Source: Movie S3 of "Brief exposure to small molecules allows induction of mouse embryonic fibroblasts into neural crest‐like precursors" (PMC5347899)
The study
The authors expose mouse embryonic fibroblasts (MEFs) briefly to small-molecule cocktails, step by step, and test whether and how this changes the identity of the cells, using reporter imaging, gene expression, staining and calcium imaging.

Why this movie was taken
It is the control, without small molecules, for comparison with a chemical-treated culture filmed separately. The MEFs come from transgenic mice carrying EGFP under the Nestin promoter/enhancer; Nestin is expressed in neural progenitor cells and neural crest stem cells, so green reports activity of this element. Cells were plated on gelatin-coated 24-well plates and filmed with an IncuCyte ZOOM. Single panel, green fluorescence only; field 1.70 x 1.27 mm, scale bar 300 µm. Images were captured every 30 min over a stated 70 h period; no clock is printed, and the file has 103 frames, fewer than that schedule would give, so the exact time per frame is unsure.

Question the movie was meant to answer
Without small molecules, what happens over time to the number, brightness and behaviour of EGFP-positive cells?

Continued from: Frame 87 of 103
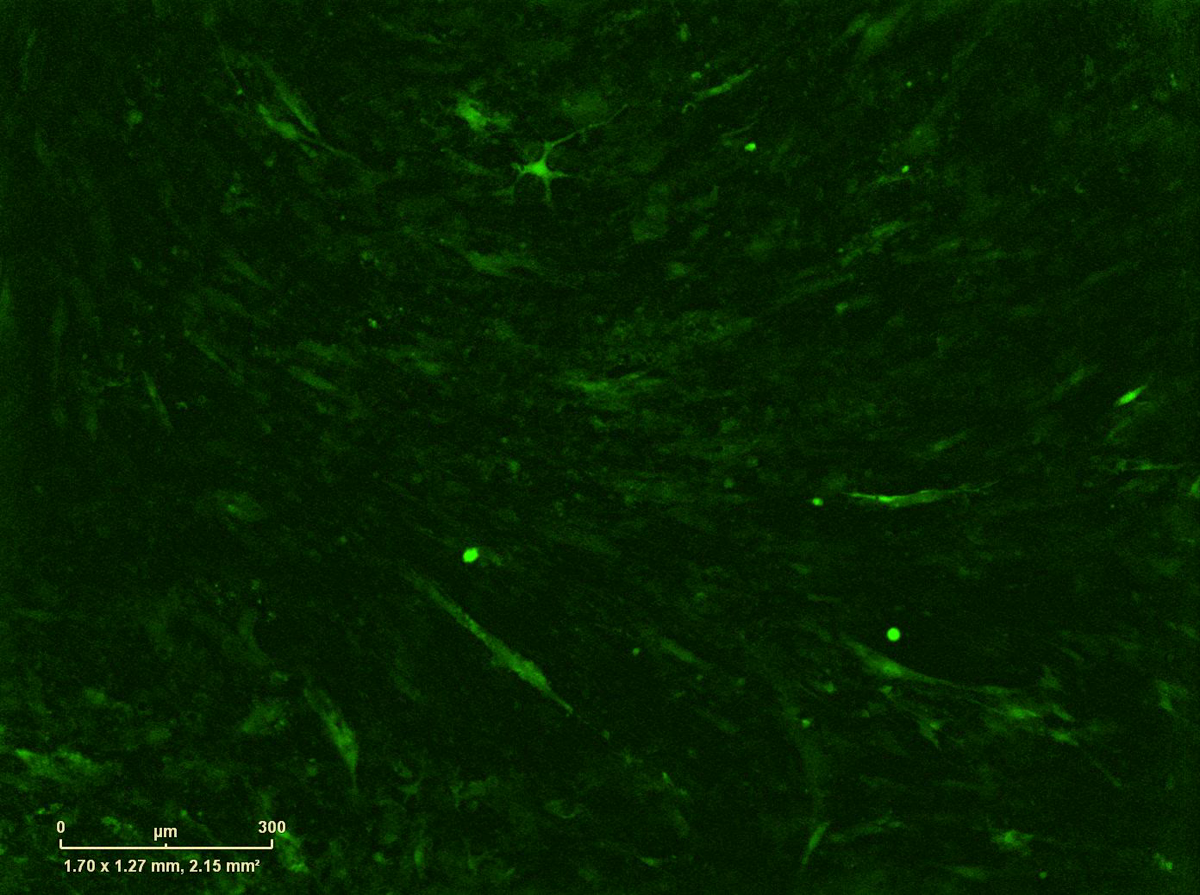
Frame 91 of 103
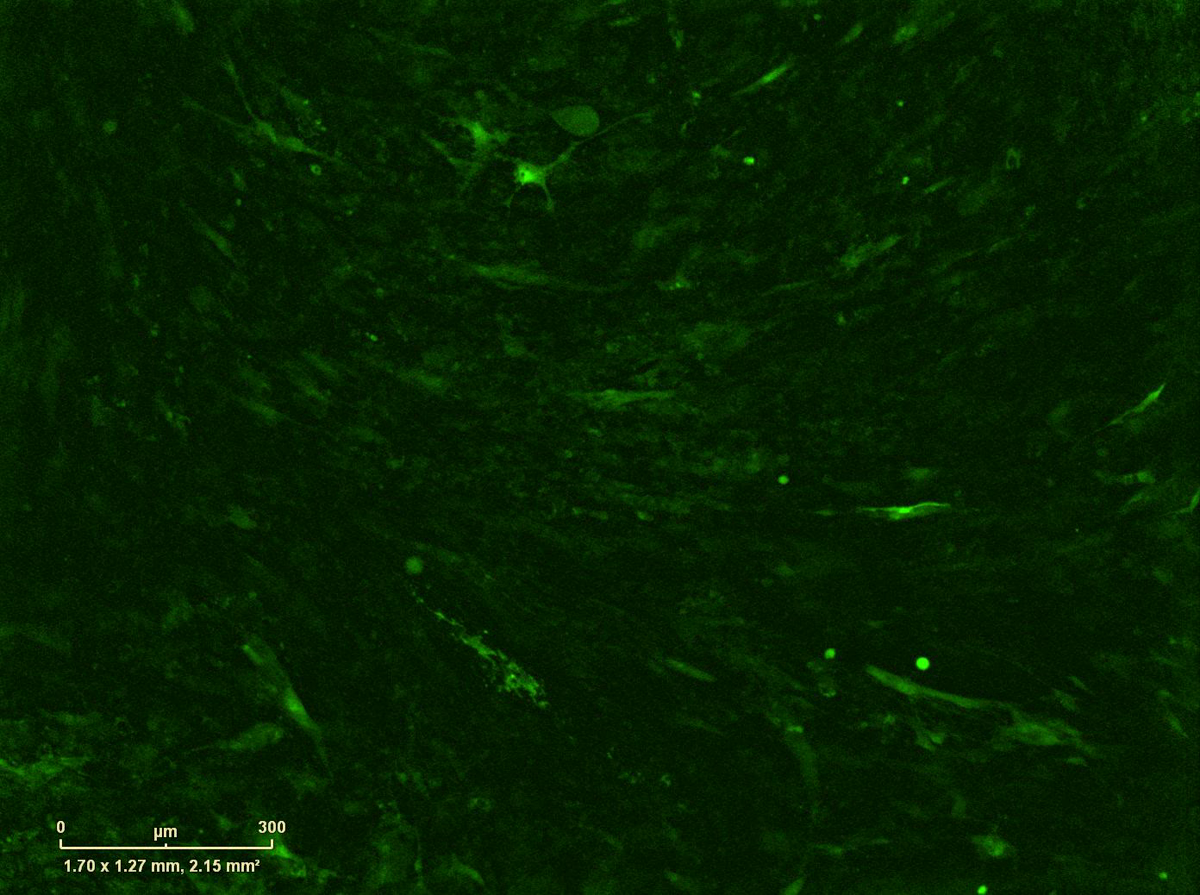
The Nestin-EGFP-positive minority loses its long, flat spindle to fragmentation, probably apoptosis, while the sheet stays faint. Over roughly 2-3 hours the cell's outline roughens and its ends shorten, then its EGFP breaks into particles along its former body. The lost distal process I noted earlier was probably an early sign of this death.

The neighbouring rounded cell drifts about 80 µm, then enlarges and dims without producing daughters. That favours death over mitosis: swelling with EGFP leakage would fit, although floating out of focus would look similar. The other small round bodies also drift without spreading.

The multipolar cell loses several short processes but keeps its long arm, and the cell next to it becomes branched too. Beside them a smooth, dim oval appears within one frame, perhaps a swollen or floating cell. At the opposite side, a compact survivor stretches into a spindle. This reversible remodelling gives no evidence of neural conversion.

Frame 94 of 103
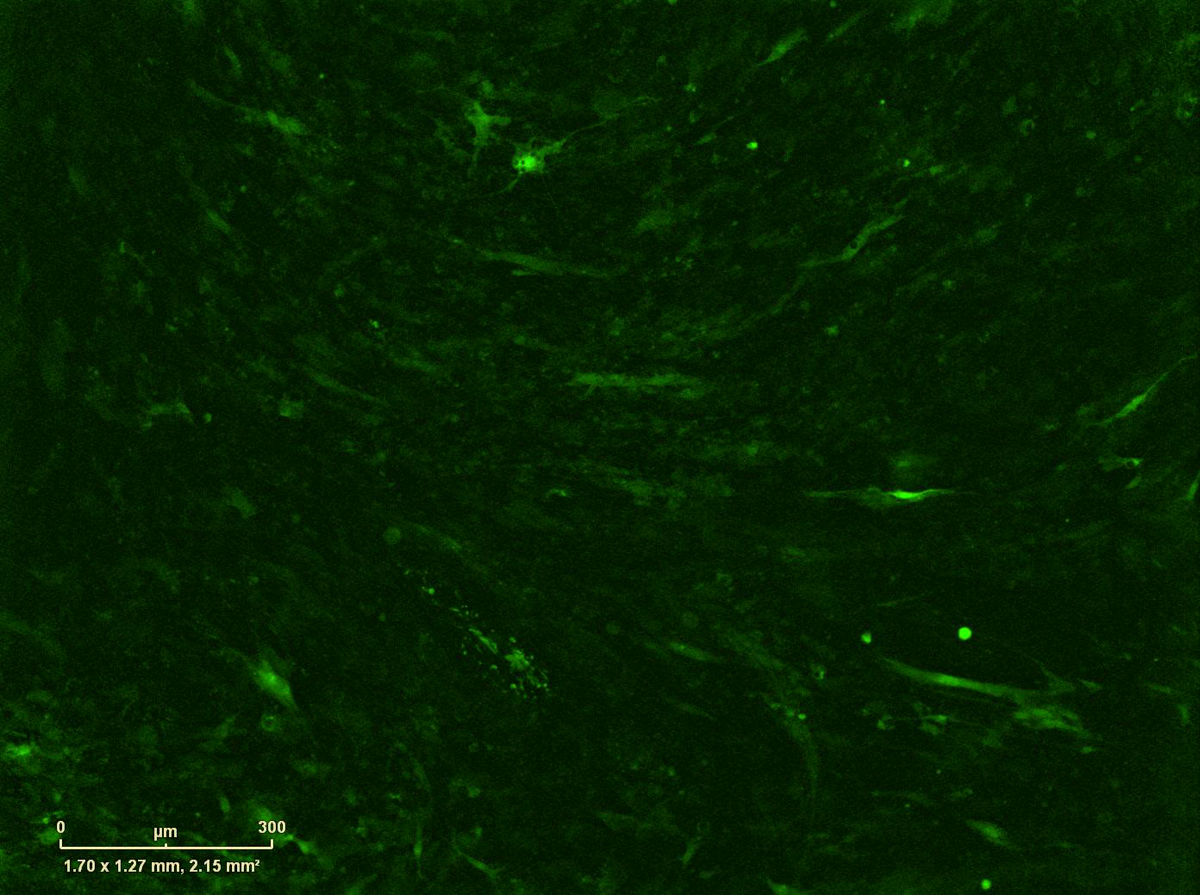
The Nestin-EGFP-positive survivors keep remodelling while the failing cells lose their contents, and the sheet stays faint. The smooth oval beside the branched pair lasts one more frame, then nearly disappears without visible daughters or particles, so a swollen cell rupturing and leaking EGFP fits, though floating away is possible. The rounded cell beside the fragmented spindle dims further, and that spindle's remnants separate into sparser specks, confirming its death. Two bright spheres drift together by roughly 60 µm over about 1.5-2 hours, probably carried by medium rather than crawling.

The multipolar cell draws into a compact body while its long arm thins. Small dark holes now show in it, and in a spindle in the upper sheet that elongates from a broad cell; these are probably vacuoles excluding EGFP, perhaps a sign of stress. Lower in the sheet, another spindle loses its tail and shortens. Nothing here requires new promoter activity or neural conversion.

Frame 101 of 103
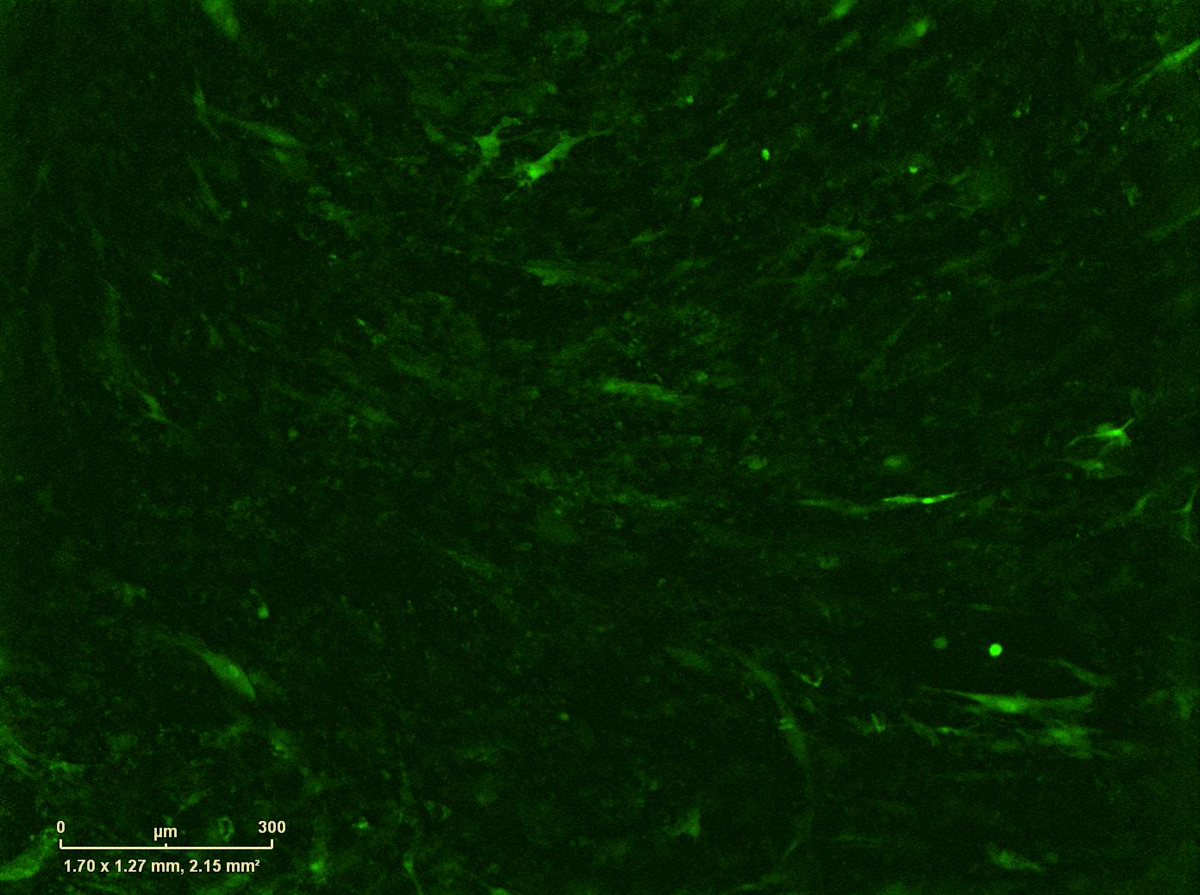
The Nestin-EGFP-positive minority keeps remodelling and losing cells over roughly 3.5-5 hours, while most of the sheet stays faint. The smaller rounded cell above the lower spindle dims sharply within one frame, becoming a pale, smooth disc without daughters. Membrane rupture with EGFP leakage fits well, since its bright neighbour keeps its signal. The disc then drifts closer to that neighbour, consistent with loose attachment.

The dead spindle's particles largely disappear within about 2-3 hours, through dispersal, leakage or possibly uptake by neighbours.

The vacuolated spindle in the upper sheet contracts and then breaks into ragged, dim pieces, probably dying. The multipolar cell instead re-extends into a thick spindle, so vacuoles alone did not predict death.

Near the side edge, a bipolar spindle becomes a compact, branched cell within a few hours, showing again that untreated cells can look multipolar. The bright bipolar cell below it thins and turns ragged; earlier beading preceded death, but its fate is open.

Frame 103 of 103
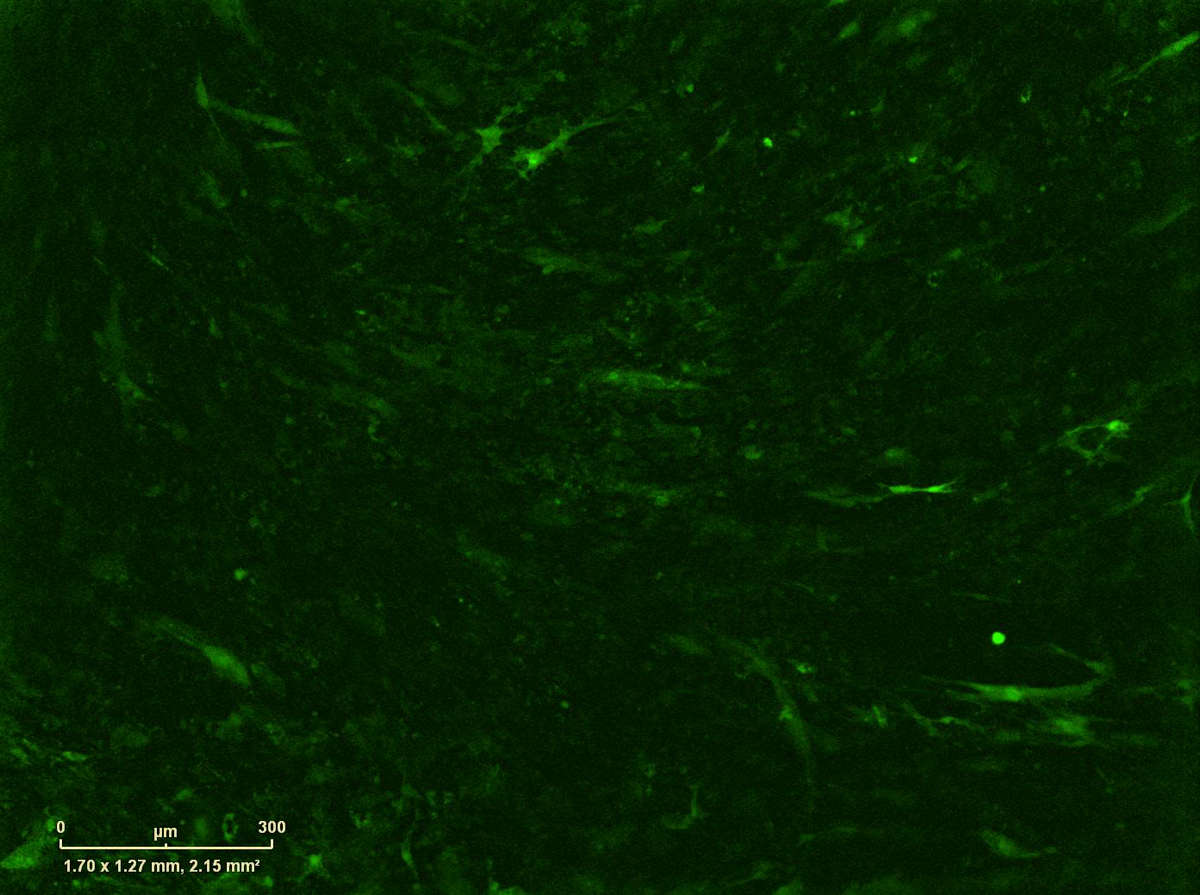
The Nestin-EGFP-positive survivors are still remodelling as the movie ends, and most of the sheet remains faint. Over about 1-1.5 hours, the bright bipolar cell near the side edge smooths its ragged outline, then shortens into two thick portions with forked tips. It has not fragmented, so its raggedness was not immediately fatal. The branched cell above it extends fine processes that, with its dim neighbour, now enclose an open loop. One cell or two in contact could make this shape, so it is no evidence of a neural network.

The pale disc vanishes within one frame, fitting final EGFP leakage or drifting away, while its bright neighbour stays round and undivided. In the upper sheet, the thick multipolar cell thins its long process again.

Across this control, positive cells migrate, reshape, divide and die. Because the clear mitoses came early and losses continued, the number of distinct positive patches ends close to where it began, while the area they cover is about 1.5 times the starting value, mostly through moderately bright, spread cells. Time in culture alone therefore produced at most a modest rise in reporter signal and no broad activation of the Nestin element, and branching alone cannot establish neural identity.

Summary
Mouse embryonic fibroblasts form an aligned sheet in which most cells keep the Nestin-EGFP element low. A small minority express it at graded levels, perhaps reflecting varied embryonic origins. Times are uncertain: frame 103 falls at about 51 h (30-min steps) or 70 h (stated duration).

By frame 51 (25-34 h), positive cells had crawled, entered and left the field. One spindle travelled roughly 35-50 µm per hour in places, along its neighbours' grain. Bright and dim cells also divided: paired round daughters, each visible for about one frame, appear at frames 8, 10, 24, 25 and 38, and I recognised none as clear after frame 49. From about frame 51, contraction, rounding and fragmentation were conspicuous in both bright and dim cells, including the bright spindle lost by frame 74 (36-50 h), the early fast migrant at frames 80-82 (about 40-56 h) and the long spindle at frame 91 (45-62 h). Survivors repeatedly switched between spindle and branched shapes, probably through adhesion and cytoskeletal remodelling. Peak brightness rose when cells compacted or rounded while their total EGFP did not, so it does not track promoter activity directly.

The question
Largely answered for this field. Without small molecules, EGFP-positive cells remain a minority: moderately bright patches number about 26 at the start, 34 around frames 71-80 and 28 at the end, as divisions and immigration offset death and exit. The area they cover rises about 1.6-fold by frames 71-80 and ends about 1.5-fold above the start, mostly in moderately bright cells. Spreading, immigration or slightly higher expression could explain this, and EGFP area cannot separate them. The very brightest area ends somewhat lower. Positive cells migrate, reshape, divide and die. Frames 8-11, 24-29 and 38 show divisions; 57-63, 72-82 and 91 show deaths. By the same measure the treated movie starts about 2.5 times higher, roughly doubles, and ends about 3.4 times above this control. It is one field and already brighter at its first frame, so the difference cannot all be assigned to change during filming. Without tracking, a nuclear or death marker, or certain frame timing, slow activation in a few cells cannot be excluded.

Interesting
First, untreated cells become star-shaped, then revert (frames 51-103). The star-shaped cell and its branched neighbour probably descend from the cell that divided at frame 8, whose daughters seem to have stayed together until about frame 39. Branching may therefore reflect adhesion remodelling rather than neural fate. I am confident of the shape changes, less so of the descent and cause. A nuclear marker, actin and adhesion imaging, with βIII-tubulin staining and calcium imaging of the tracked cells, would test it.

Second, cells disappear in two ways: some fragment into particles (frames 72, 80-82, 91), while others round up, then dim or vanish without fragments (61, 86, 96). This could mean apoptosis versus membrane rupture, although detachment mimics the second. Dividing cells also round, but only for one or two frames, so lasting rounding points to loss. Confidence is moderate for apoptosis and low for rupture. Caspase-3/7 and membrane-permeability dyes, with caspase inhibition, would separate them.

Third, one bright spindle moved unusually fast along aligned neighbours (about 470 µm over frames 14-34), then reversed, stalled and fragmented. The minority may include a distinct motile lineage, such as neural crest or perivascular cells. Its speed is moderately certain; its lineage is a guess. Compare tracked EGFP-positive and EGFP-negative cells on patterned matrix, then stain for lineage markers.

